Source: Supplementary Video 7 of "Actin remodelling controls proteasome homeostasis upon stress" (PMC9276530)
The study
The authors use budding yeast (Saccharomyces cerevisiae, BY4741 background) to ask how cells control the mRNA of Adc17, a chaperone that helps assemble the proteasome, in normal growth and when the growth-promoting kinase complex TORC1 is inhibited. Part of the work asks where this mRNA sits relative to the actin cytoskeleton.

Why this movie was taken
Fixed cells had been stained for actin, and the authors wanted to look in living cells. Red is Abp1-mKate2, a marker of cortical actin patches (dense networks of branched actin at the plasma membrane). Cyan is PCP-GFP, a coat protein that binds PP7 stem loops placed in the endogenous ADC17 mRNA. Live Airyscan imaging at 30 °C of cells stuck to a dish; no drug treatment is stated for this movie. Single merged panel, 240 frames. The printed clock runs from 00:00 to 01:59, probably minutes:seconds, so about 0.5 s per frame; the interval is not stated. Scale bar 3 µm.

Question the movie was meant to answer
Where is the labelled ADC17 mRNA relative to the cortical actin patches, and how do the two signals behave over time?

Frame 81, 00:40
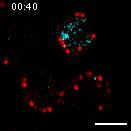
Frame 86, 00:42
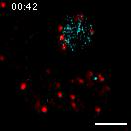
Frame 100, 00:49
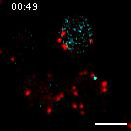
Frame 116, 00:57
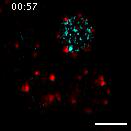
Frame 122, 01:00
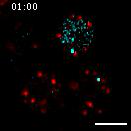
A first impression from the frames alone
PCP-GFP focus appears to creep about 1.9 µm one way round the cortex at nearly constant depth. The notes treat this cell's foci as coming and going at several separate stretches. Placed in order, the sampled positions form a fairly smooth arc. The focus starts near the edge facing the upper cell at 00:40-00:49, is further round at 00:54-01:05 and 01:12, further again at 01:24-01:32, and reaches the outer flank by 01:42-01:52. By eye this is about 70 degrees of arc in about 70 s, roughly 25-30 nm/s, with the distance from the estimated cell centre changing little. Cell drift is unlikely because the Abp1-marked outline stays in place. The pace is far slower than published actin-cable flow or myosin V transport, so slow sliding on the cortex, cortical ER or an eisosome/endocytic scaffold would fit better. A random walk confined to the cortex, or successive RNAs, could produce the same order. From 00:23 to 00:40 the focus went the opposite way, which argues for caution. If real, the RNA is held at the cortex but is mobile along it, which differs from both fixed anchoring and random visits.

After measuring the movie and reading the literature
Slow RNA drift along cell edge looks random
In one yeast cell a labelled RNA spot was seen at places up to about 2 µm apart around the cell edge over 73 seconds, but with long pauses, hidden gaps and a large opposite jump just before, so directed travel is not shown and slow random wandering is the likelier reading.

The question is whether an ADC17 mRNA spot in one yeast cell travels one way along the cortex, held there but mobile. The decisive tests cannot be run on this movie: it has no static cortical landmark, no cortical ER or cable marker and no z-stack.

The spot is real (n = 1). I tracked it in 116 frames, far brighter than any second peak, and two bright spots never appear together. Its positions match the first reader's: 1.89 µm net around the edge between frames 81 and 227, average 32 nm/s, R2 0.94.

The wider description does not hold. In the three longest bouts after frame 81 it is almost still, and 0.88 of 2.0 µm was covered while unseen. It dips up to 516 nm inside the Abp1 ring. Just before the run, its position changed 0.97 µm the other way in 4 unseen seconds. Fitting drift in addition to a random walk (D near 0.01 µm2/s) is not justified, and consecutive steps show no bias.

Some results go against plain wandering. If the track begins at frame 74, so straight a run has P 0.014; allowing any start and direction it is 0.25, provided one RNA is followed throughout. A simulated shell walk seen in one slice gives such a run in about 2% of tracks, and a straight line fits slightly better than plateaus. The 0.97 µm jump is about three SD for the fitted walk, so a second RNA or a faster mode is possible. Patch motion cannot exclude rotation: its error equals the spot's own rate, and it drifts the same way late in the movie though not earlier.

A clear comparable arc occurs in 2 of 7 tracked cells: this one and the bud in Video 8, at 33 nm/s, where the spot then goes back 0.83 µm. Video 6 is partial. In another Video 8 cell the spot lies deep inside. The spot here is not riding Abp1 patches: the nearest is a median 577 nm away.

The paper calls patch contacts transient and leaves direction and mechanism of movement open (Extended Data Fig. 3c). Its rebuttal says the RNA leaves the confocal plane. The nearest paper I opened reports start-stop wandering of other yeast mRNAs at net rates near 0.04 µm/s; only the numbers for this spot are left as new.

I conclude that slow, paused wandering near the rim in one optical plane is the likeliest reading (about 65%, inferred). Carrier and confinement are untested. Three-dimensional tracking with Pil1, cortical ER and cable markers would decide.

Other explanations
A. Slow directed sliding on cortex, cortical ER or an endocytic/eisosome scaffold, about 8%. For: 32 nm/s, R2 0.94, P 0.014 from frame 74, BIC line over plateaus. Against: drift not supported, flat long bouts, inward dips, Video 8 bud turns back.
B. Movement with a peripheral actin cable, about 9%. For: about 70% of ADC17 mRNA on cables in fixed cells; Video 6 focus beside rim cables. Against: cables not labelled here; reviewer 3 calls Videos 5-6 stop-and-start because cables move.
C. Riding Abp1 patches, about 2%. Nearest patch median 577 nm; 6% within 300 nm against 20% for arbitrary arc positions. The cyan was subtracted from red, which could hide close overlap.
D. Successive RNAs account for the order, about 8% as main cause. For: long gaps; the 0.97 µm jump at 66-74 is about 3 SD for the fitted D. Against: never two bright spots together. If only the 66-74 change is a new RNA, the later run looks less like chance.
E. Cell rotation, about 8%. Against: cell centre stable in 60-frame blocks; patch rotation is opposite or near zero in frames 100-150 while the spot advances. For: the test is weak, errors about 1 deg/s equal the spot's own 1 deg/s, and the summed patch estimate rises by roughly 30 deg in frames 150-210, alongside the spot's late movement. Single windows reach 9 deg/s (near side, frames 200-220) and -5.5 (far side, 120-140), which I read as tracking error.
F. Noise or compression artefact, under 1%.

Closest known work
Nearest opened: PMC7650813 (passages): MFA2 and PGK1 mRNA in live mating yeast; circuitous, start-stop routes with 'aimless wandering', net 2D displacement rate 0.04 µm/s, linear (random) MSD for an oscillating granule; cites ASH1 velocities 0.2-0.44 µm/s and corralled ASH1/IST2 motion at the bud cortex. Same class and similar net rate; different RNA and cell state. Left as new: only the numbers for one ADC17 spot at the rim.
PMC9276530 (source, opened): same movie, dynamic contacts, no trajectory analysis found.
PMC10792233 (opened in passages): same group; Ede1 phase separation needed to recruit ADC17 mRNA to patches, interaction called highly dynamic; no along-cortex motion found.
PMC9996311 (opened in passages): GFA1-PP7 RNPs, subdiffusive in proliferating cells, attributed to nonspecific interactions and caging; warns about PP7-loop artefacts.
PMC7413667 (opened in passages): models yeast mRNA as Brownian (D 0.1 µm2/s) within cell geometry; vacuole restricts cytoplasm. The spot here is about 8-10 times slower.
PMC3281097 and PMC3322162: not opened, abstracts only (motor-associated mRNAs; dynamic cortical ER).

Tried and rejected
Rotation from Abp1-patch tracks and red kymograph correlation: inconclusive, not rejected; red correlation at 8-12 s lag peaks at about -30 deg but with correlation only 0.04-0.12. Cumulative sums for the neighbour cells are broken by empty or single-track windows. Vacuole-rim confinement from low-level averages: dark interior seen, compression blocks make it inconclusive. Drift versus plateaus: line slightly preferred, contrary to my pause-and-jump description. Patch carriage: rejected within the limits of the cyan subtraction. Two simultaneous RNAs: none in this cell. Video 5 MSD not used because two foci are mixed. Video 7 left lower cell: 38 scattered points, 2D MSD at 0.5 s about five times larger (0.074 vs 0.016), too few to interpret.

